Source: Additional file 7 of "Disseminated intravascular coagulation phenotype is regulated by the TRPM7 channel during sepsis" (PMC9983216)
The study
The authors ask whether TRPM7 takes part in clotting caused by endotoxin (bacterial LPS), using cultured endothelial cells, mice, rats, zebrafish larvae and patient blood.

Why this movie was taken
It is one of a set comparing blood flow in control and trpm7 crispant (CRISPR-Cas9 F0 knockout) larvae after saline or endotoxin was injected into the heart at 4 days post fertilization. The fli1:eGFP transgene labels endothelial cells and platelets (thrombocytes) green. A segment of the caudal vein above the midgut was filmed by confocal microscopy about 24 h after injection; the methods give one image every 2 s for 60 s, but this file has 22 frames, so its exact timing is unsure. Single panel, no scale given. Condition unsure: the caption says trpm7 crispant with saline (20 nL), whereas the text cites this file as non-crispant fli1:eGFP with endotoxin (100 ng LPS).

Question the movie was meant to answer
How many labelled platelets pass through this section of the caudal vein during the recording, and how do they move?

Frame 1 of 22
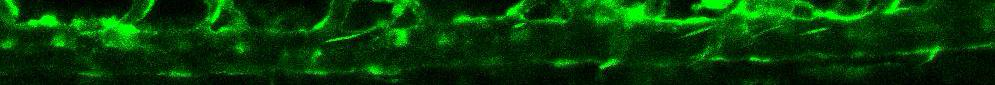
The caudal vein carries blood from the tail back toward the heart. Its endothelial cells express fli1:eGFP, so the reporter outlines the upper and lower walls and the smaller vessels that meet the upper wall. Between them runs a dim lumen, where the abundant red cells are unlabelled and plasma carries no marker; the faint haze there is probably out-of-focus endothelium and noise. Labelled thrombocytes, the nucleated fish counterpart of platelets, should show as bright bodies against it, because this promoter also labels circulating thrombocytes in other work (PMC3388482).

Quiescent endothelium normally keeps thrombocytes from sticking. In other systems, endotoxin makes endothelium adhesive and procoagulant, so cells slow, attach and clump. TRPM7, a channel-kinase passing calcium and magnesium, is the proposed contributor. Thrombocyte passage tests this, but whether this larva is a saline-injected crispant or an endotoxin-injected non-crispant is unresolved.

The vein looks open now, with no labelled mass spanning the lumen. Several thin, slanted streaks lie within the lumen near the upper wall; they may be thrombocytes smeared by moving during the scan, which would imply brisk flow, or endothelial edges. A shorter, thicker, tilted body lies at the lower wall in mid-segment. This and the rounder bright bodies near the walls could be attached thrombocytes or endothelial cell bodies. Only persistence or displacement in later frames can separate these.

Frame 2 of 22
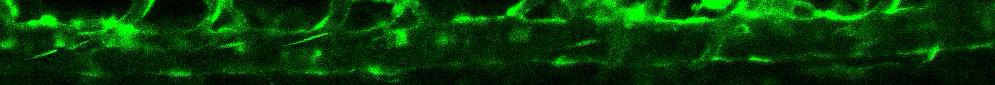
Blood is moving through the vein and carrying labelled thrombocytes with it. The thin streaks seen in the lumen a frame ago have gone from their places, and others have appeared elsewhere, including one in mid-lumen where there was none. This turnover favours passing thrombocytes over endothelial edges for most of the streaks. Their shared slant fits cells carried in one direction while the scan sweeps down the vessel. The cells cannot be matched between frames, so they may travel farther than their spacing in one interval, and speed cannot be measured by tracking.

A short, thick, tilted body at the lower wall has also vanished. It was probably a thrombocyte moving more slowly near the wall, where flow is slower, or one that had briefly touched it. Several compact bodies along both walls stay put; they could be endothelial cell bodies or adherent thrombocytes. No growing clump or blockage is visible.

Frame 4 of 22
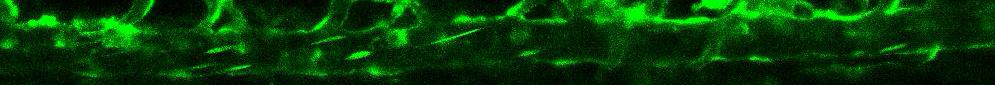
Thrombocytes keep streaming through the vein. The slanted bodies in the lumen are replaced from one frame to the next: a pair beneath the upper wall in mid-segment gives way to a single long streak, while several new cells appear in the lower lumen, nearer one end of the segment. I count roughly four or five clear passing cells at the start and seven or eight now. Such a rise could simply reflect uneven arrival of a sparse cell type, and cells crossing between images are missed, so these are not total passage counts.

The cells vary from long and thin to short and thick. The stubbier ones may be moving more slowly, but cell orientation and focal depth could also explain them. The shared slant still fits one flow direction, which cannot be fixed without knowing the scan direction.

The compact bodies along both walls remain in place and gather no visible neighbours, so nothing yet suggests a growing thrombus.

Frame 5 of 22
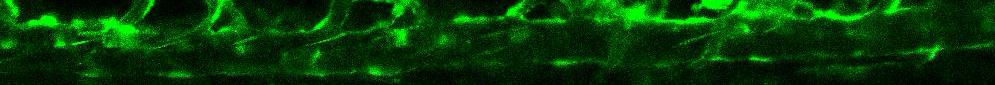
The vein is clearing each batch of thrombocytes rather than holding it. The cluster of slanted cells in the lower lumen has gone, and so have the long mid-lumen streak and the stubby, bright cell near the lower wall. That stubby cell left within one interval, so even if it was moving more slowly than the others, it was not firmly attached.

Fewer clear cells replace them, roughly four or five. They are mostly thin and faint, and include one farther along the vein where none was visible before. The drop supports uneven arrival as the explanation for the earlier rise. The faintness could mean faster passage through the scan or cells lying out of focus. One streak below the upper wall lies close to a previous one but is longer and steeper, so it is probably a new cell, although an endothelial edge is possible.

The compact wall bodies, including the one beside the departed stubby cell, persist without visibly growing. Nothing here shows thrombocytes accumulating.

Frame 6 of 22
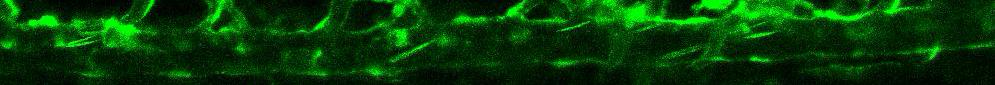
The vein is still carrying thrombocytes past its wall without visibly retaining them. A long, bright streak now crosses mid-lumen just below a compact body near the upper wall, where the lumen was empty one image earlier. It is probably a single thrombocyte smeared along its path during the scan. The compact body keeps its place and rough size, so this neighbour has not visibly joined it. Whether that body is endothelial or an adherent thrombocyte is still open.

Elsewhere the previous streaks have largely been replaced. About six clear cells are present, some in close parallel pairs, such as one in the lower lumen. A pair could be two cells travelling together by chance or loosely associated, and one image cannot tell. One slanted pair near the upper wall, by the bright vessel junction, lies almost where a streak lay before, so it may be an endothelial edge or a lingering cell. The count again fluctuates, without a trend toward slowing or blockage.

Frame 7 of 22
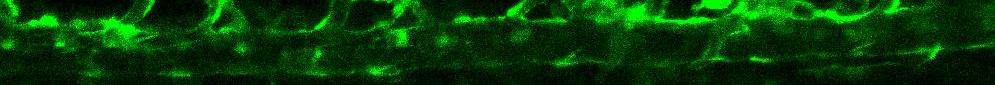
The vein has swept away most of the previous thrombocytes, and few have replaced them. The long streak in mid-lumen is gone, while the compact body just above it keeps its place and rough size. That cell therefore passed the body without being visibly captured. The parallel pair in the lower lumen has gone too, so if those two cells were associated, they were not anchored to the wall.

The slanted pair by the bright vessel junction is no longer distinct where it lay, which favours passing cells over the fixed endothelial edge I suggested earlier.

Only about two to four faint or short candidates remain, including a slanted body against the lower wall in mid-segment. It may be a thrombocyte passing close to the endothelium or briefly touching it; persistence would distinguish these. The lull probably reflects uneven arrival of sparse cells. With the lumen still open and no growing clump, it does not by itself indicate slowed flow.

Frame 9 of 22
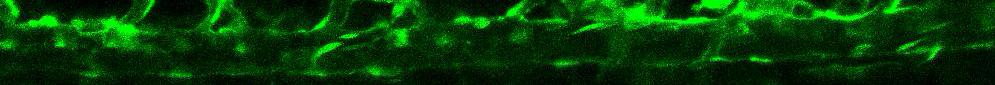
Thrombocytes arrive again in a burst, so the vein is still being supplied and the earlier lull looks like a gap between cells rather than failing flow. The lumen first empties almost completely. The slanted body against the lower wall leaves within one image while the flat wall segment under it stays, so that cell was passing or touching only briefly.

About six or seven clear cells then appear within a single image. Two bright ones lie one behind the other in mid-lumen, with a fainter streak beside them, another runs beneath the upper wall near the bright vessel junction, and two or three slant together toward the far end. Chance or a small pulse in delivery could group them this way; loose association is also possible.

The thickest cell curves down toward a persistent compact body, perhaps by overlap or contact. A rounded body is also new at the upper wall, possibly a slow or touching thrombocyte. Whether either stays will show whether it has attached.

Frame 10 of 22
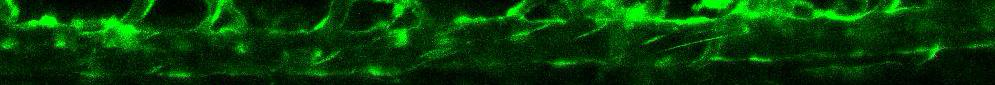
The vein washes out most of the burst and receives another set of thrombocytes, so delivery and clearance both continue. The two bright cells lying one behind the other in mid-lumen are gone. The thick one that curved onto a persistent compact body left that body behind, so it was overlapping or touching it only briefly. A thinner streak now lies beside the same body, probably the next passing cell.

Roughly six to eight clear streaks are present, including a long, thin one crossing the lumen below the bright vessel junction, with a shorter one close by, and a faint group farther back. The thinness probably reflects fast passage during the scan, though focal depth could contribute.

The rounded body at the upper wall has also left within one image, and the wall there looks as it did before. It was therefore a thrombocyte passing or touching the endothelium briefly, not an attached one. Toward the far end, a steep body remains against the lower wall while its slanted neighbours leave; it lay there from the start, so it is probably endothelium. Neither site has gathered a clump, and the lumen stays open.

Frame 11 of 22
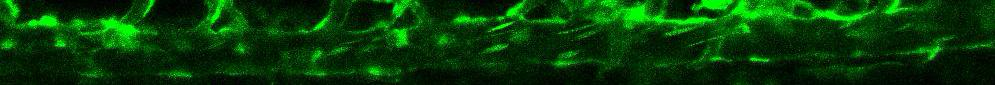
The vein receives its densest set of thrombocytes so far, roughly eight to ten clear cells, while most of the previous set is swept out. Thicker cells now lie near the path of the long, thin streak below the bright vessel junction, and a fainter thin line still runs close to it; that could be another cell or an endothelial edge. In mid-segment, two bright cells now run parallel, one just beneath the upper wall and one deeper, with others slanting close behind.

The newcomers are separated by dark lumen, so they look like single cells arriving together rather than an aggregate. Their similar slant suggests similar speeds at different depths in the stream. Being stubbier than the long streak, they may be moving somewhat more slowly, perhaps at another phase of the heartbeat, though focus could also differ.

The compact bodies along both walls, including the steep one at the lower wall, persist without visible growth, so clot build-up is not evident. The higher count probably reflects uneven arrival again.

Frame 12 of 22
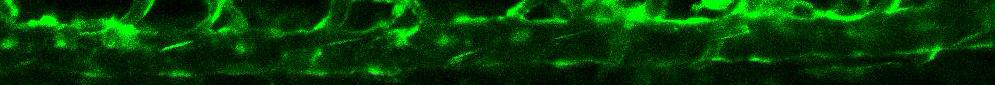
The vein clears its densest set of thrombocytes within one interval, so that crowding was a transient arrival, not the start of retention. Both parallel cells in mid-segment are gone, leaving dark, open lumen beneath an unchanged upper wall. The two were therefore not held by the endothelium, and their slightly stubbier shape did not signal an impending stop. A slanted cell overlying the lower wall has also left, exposing the flat wall segment beneath it.

About five or six clear cells remain or have newly arrived, spread widely along the vessel. They include a bright, isolated one in a stretch that was empty before. A slanted pair near the bright vessel junction resembles streaks seen there one image ago, so replacement, lingering or an endothelial edge are all possible.

A compact body just below the upper wall, in place since the start, now carries a bright, slanted addition on the side facing the lumen's next stretch. The likeliest cause is a passing thrombocyte overlapping or touching it. It has not visibly gathered a clump.

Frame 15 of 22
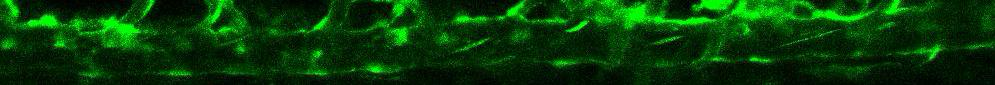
The vein passes through another lull and refills, so thrombocyte delivery remains intermittent but unblocked. The bright, isolated cell seen earlier leaves within one image and about six others take over. One of them is curved, its streak bending from the mouth of a vessel at the upper wall, toward the far end, into the lumen. It is probably a thrombocyte joining the vein from that tributary; in zebrafish trunk models, intersegmental veins sit at higher pressure than the caudal vein and drain into it (PMC10721208). It is gone an image later.

The lumen then thins to two or three clear cells, one of them thick and low in the lumen, and that one also leaves. About five clear cells and a few faint ones then arrive together, spread along the vessel and separated by dark lumen, which argues against an aggregate.

The brightest newcomer is thick and curved, just beneath the upper wall. It may be moving slowly or touching endothelium; its curve could reflect a change in speed during the scan.

The compact body below the upper wall has lost its slanted addition, so that was a passing cell. By the bright vessel junction the slanted pair has gone but a small spot remains, as before, probably endothelium. The steep lower-wall body persists, and neither visibly grows.

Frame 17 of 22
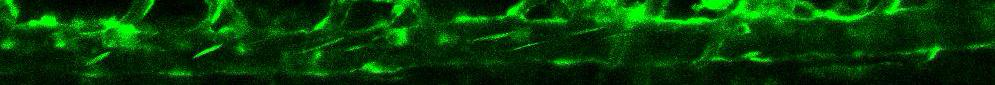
The vein clears the last set of thrombocytes and then receives a fresh burst, so supply and washout continue. The thick, curved cell beneath the upper wall leaves within one image, so it was passing or touching only briefly. In the lull that follows, about four clear cells remain in the lumen, including a slanted pair below the bright vessel junction. A broad, bright body also lies slantwise along the upper wall at the mouth of a vessel toward the far end, and it is gone an image later. It was probably one or more thrombocytes passing between that vessel and the vein; which way they went cannot be seen.

About eight or nine cells then appear, nearly all in one half of the segment while the other half holds almost none. That patchiness fits a sparse cell type arriving unevenly, and chance alone could produce it. Two cells near one end are short and thick, while those in mid-segment are long and thin. The thick ones may be slower, but focus could also explain it.

One compact body at the lower wall now looks broader and tilted, probably because a passing cell overlaps or touches it. The steep lower-wall body persists without visible growth, and the lumen stays open.

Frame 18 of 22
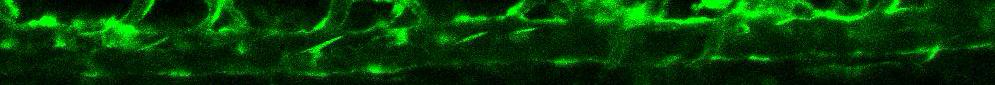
The vein washes out most of the last burst within one interval, so that crowding did not lead to retention. Both short, thick thrombocytes near one end are gone, one of them leaving open, dark lumen below the upper wall. Their stubby shape therefore again did not signal firm attachment.

The compact lower-wall body that had looked broad and tilted is small and flat again. A passing cell probably overlapped or briefly touched it, and it kept no visible addition.

About six clear cells are present, four of them again in the same half of the segment. The brightest, near a vessel joining the upper wall, is a long streak whose end lies over the compact body that a thick cell overlapped earlier; that body makes the fainter extension beneath it. The streak may be a cell passing in front or one slowing or touching there. Thin streaks lay close by one image earlier, so lingering is possible, and persistence will decide. The steep lower-wall body remains without visible growth.

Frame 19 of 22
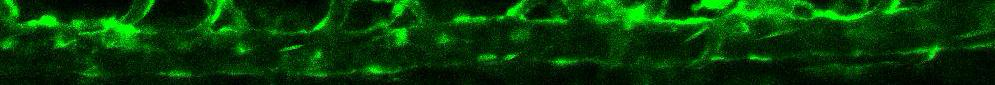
The vein clears the bright, thick thrombocyte near the vessel joining the upper wall, while the compact body beneath it stays. A passing cell had therefore overlapped that body, which has kept its place and size since the recording began and gained nothing from the encounter. It is probably endothelium seen partly out of focus, though a firmly held thrombocyte is not excluded. A new slanted streak nearby is more likely the next passing cell than the departed one shifted, though identity cannot be followed between images.

About five or six clear cells are present, and most now lie in the half of the segment that was nearly empty, which supports patchy arrival rather than a region that excludes cells. Two short bodies have appeared close together near the lower wall, where flow is probably slower; they may be passing or touching, and persistence will tell. The steep lower-wall body remains without visible growth, and the lumen stays open.

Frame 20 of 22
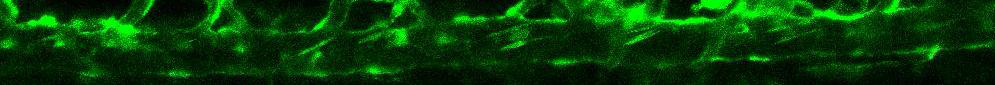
The vein sweeps out the two short thrombocytes near the lower wall within one interval, leaving open lumen there. Those cells were therefore passing or touching only briefly, and their closeness to the endothelium did not lead to firm attachment.

Another burst replaces them, with roughly eight to ten cells, nearly all in the upper half of the lumen and spread along much of the vessel, about as dense as the fullest set seen before. The brightest is a long streak beneath a bright endothelial mass at the upper wall, where the lumen was empty one image earlier. A dark gap separates it from that wall, so it is probably in free flow. A fainter parallel streak beside it may be a second cell. A close pair also appears in mid-segment, perhaps travelling together by chance.

The compact body near the vessel joining the upper wall persists although another streak now slants just above it. Neither it nor the steep lower-wall body visibly grows, so supply and washout still continue without evident clot build-up.

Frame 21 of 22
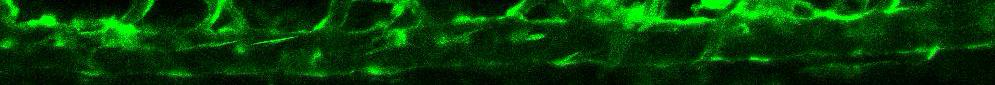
The vein clears the last burst and carries fewer thrombocytes, roughly four or five clear cells, so delivery dips again without any sign of retention in the lumen. The bright streak beneath the endothelial mass is gone, leaving dark lumen there, which supports free flow for that cell. In its place, bright slanted streaks have appeared inside the vessel that meets the upper wall beside the mass, reaching down to its mouth. They are probably one or more thrombocytes in that tributary, perhaps about to join the vein, though one image cannot show which way they move. The close pair in mid-segment has also been replaced, so neither cell was anchored.

The most striking newcomer in the lumen is a very long, thin, shallow streak below the upper wall. Its shallow slope probably means a thrombocyte moving faster than its neighbours, covering more distance per scan line, although two cells in file could look similar. By contrast, a shorter, thicker, steeper body now lies over the flat lower-wall segment, where flow should be slower; it may be passing or briefly touching.

The compact body near the upper-wall vessel and the steep lower-wall body persist without visible growth.

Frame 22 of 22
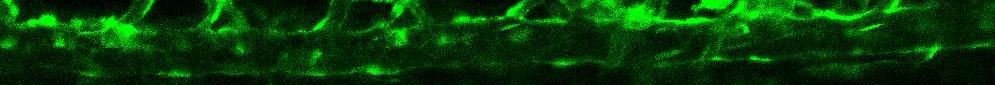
The vein ends the recording still washing thrombocytes through, in another lull of roughly two to four clear cells. The very long, shallow streak below the upper wall is gone, as is the steeper body at the lower wall, where the flat endothelial segment remains. That cell was therefore passing or touching only briefly. In mid-segment, one slanted streak has been replaced by another closer to the upper wall; this could be a new cell or the same one displaced.

The streaks inside the tributary beside the endothelial mass have mostly gone, but extra signal lingers at its mouth. A labelled cell may be slower there than in the main stream, or a second one may have followed; the recording ends before this can be settled.

The compact body near another upper-wall vessel and the steep lower-wall body remain without visible growth. Their persistence favours endothelium, but firmly held thrombocytes are not excluded.

Across the movie, most labelled cells pass singly or in loose groups and leave within one image, without evident clot build-up. Sparse sampling prevents a total passage count. Open flow would fit a saline-injected crispant, but cannot rule out an endotoxin-injected non-crispant or show what TRPM7 does without the matched movies.

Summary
The caudal vein returns blood from the tail to the heart. fli1:eGFP marks its endothelium and the thrombocytes travelling through the unlabelled plasma and red cells, as known for this line (PMC3388482). At the stated 2 s interval, the 22 frames span about 42 s, but the timing is unsure. Throughout, thrombocytes appear as slanted streaks, probably because they move during each scan, and nearly all leave within one interval. They arrive unevenly: about five to seven are visible in frame 1 (0 s), none to one in frame 8 (about 14 s), eight to ten in frames 11 (about 20 s) and 20 (about 38 s), six in frame 18 (about 34 s) and four or fewer in frame 22 (about 42 s). Cells near the wall, including thick ones, also leave; a rounded cell at the upper wall in frame 9 was gone in frame 10. A few labelled cells appear at the mouths of vessels meeting the upper wall (frames 13, 16 and 21). A steep lower-wall body and a compact body near an upper-wall vessel stay from frame 1 to 22, so they are probably endothelium. No growing clump or blockage appears.

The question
The movie answers this partly. An image holds on average about five to seven labelled cells, roughly 105 to 145 sightings in all. This is not a passage count: cells crossing between images are missed, and a cell could be seen twice. The cells move singly or in loose groups, with a shared slant that suggests one direction, and almost none stays. The changes from frame 6 to 7, 11 to 12 and 20 to 21 show this best. Cells cannot be matched reliably between images, so speed and direction are not fixed. In the movie captioned as endotoxin in a non-crispant, cells look rounder and pass in a few groups separated by nearly empty spells. The present movie looks different, with elongated streaks in almost every image. This leans toward the captioned saline-injected crispant, but one larva per condition, possible scan differences and doubtful file labels leave the condition and TRPM7's role open.

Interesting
1. Thrombocytes favour the upper half of the lumen: about two thirds of sightings (95 of 139) lie there. Red cells could be pushing them toward that wall, or vessels joining there could deliver them. Confidence in the bias is moderate, because focal depth and the estimated wall positions could contribute. Fast volumetric imaging with labelled red cells would test the cause.

2. Arrivals look like bursts and lulls, sometimes in only half the segment (frame 17), yet the counts vary no more between images than random arrivals would. Chance may therefore suffice, without pulsed release or a heartbeat effect. With 22 images the test is weak; high-speed imaging with a heartbeat record would settle it.

3. Labelled cells seem to join from side vessels: a curved streak bends from a vessel mouth into the lumen in frame 13, a broad body lies at the same region in frame 16, and streaks fill another side vessel in frame 21, with signal lingering at its mouth in frame 22. In trunk models, intersegmental veins drain into the caudal vein (PMC10721208), so entry is likely, but direction was not seen. Faster imaging, with a thrombocyte-specific reporter such as cd41:GFP and differently labelled endothelium, would show whether cells slow at these mouths and whether endotoxin or TRPM7 loss changes that.

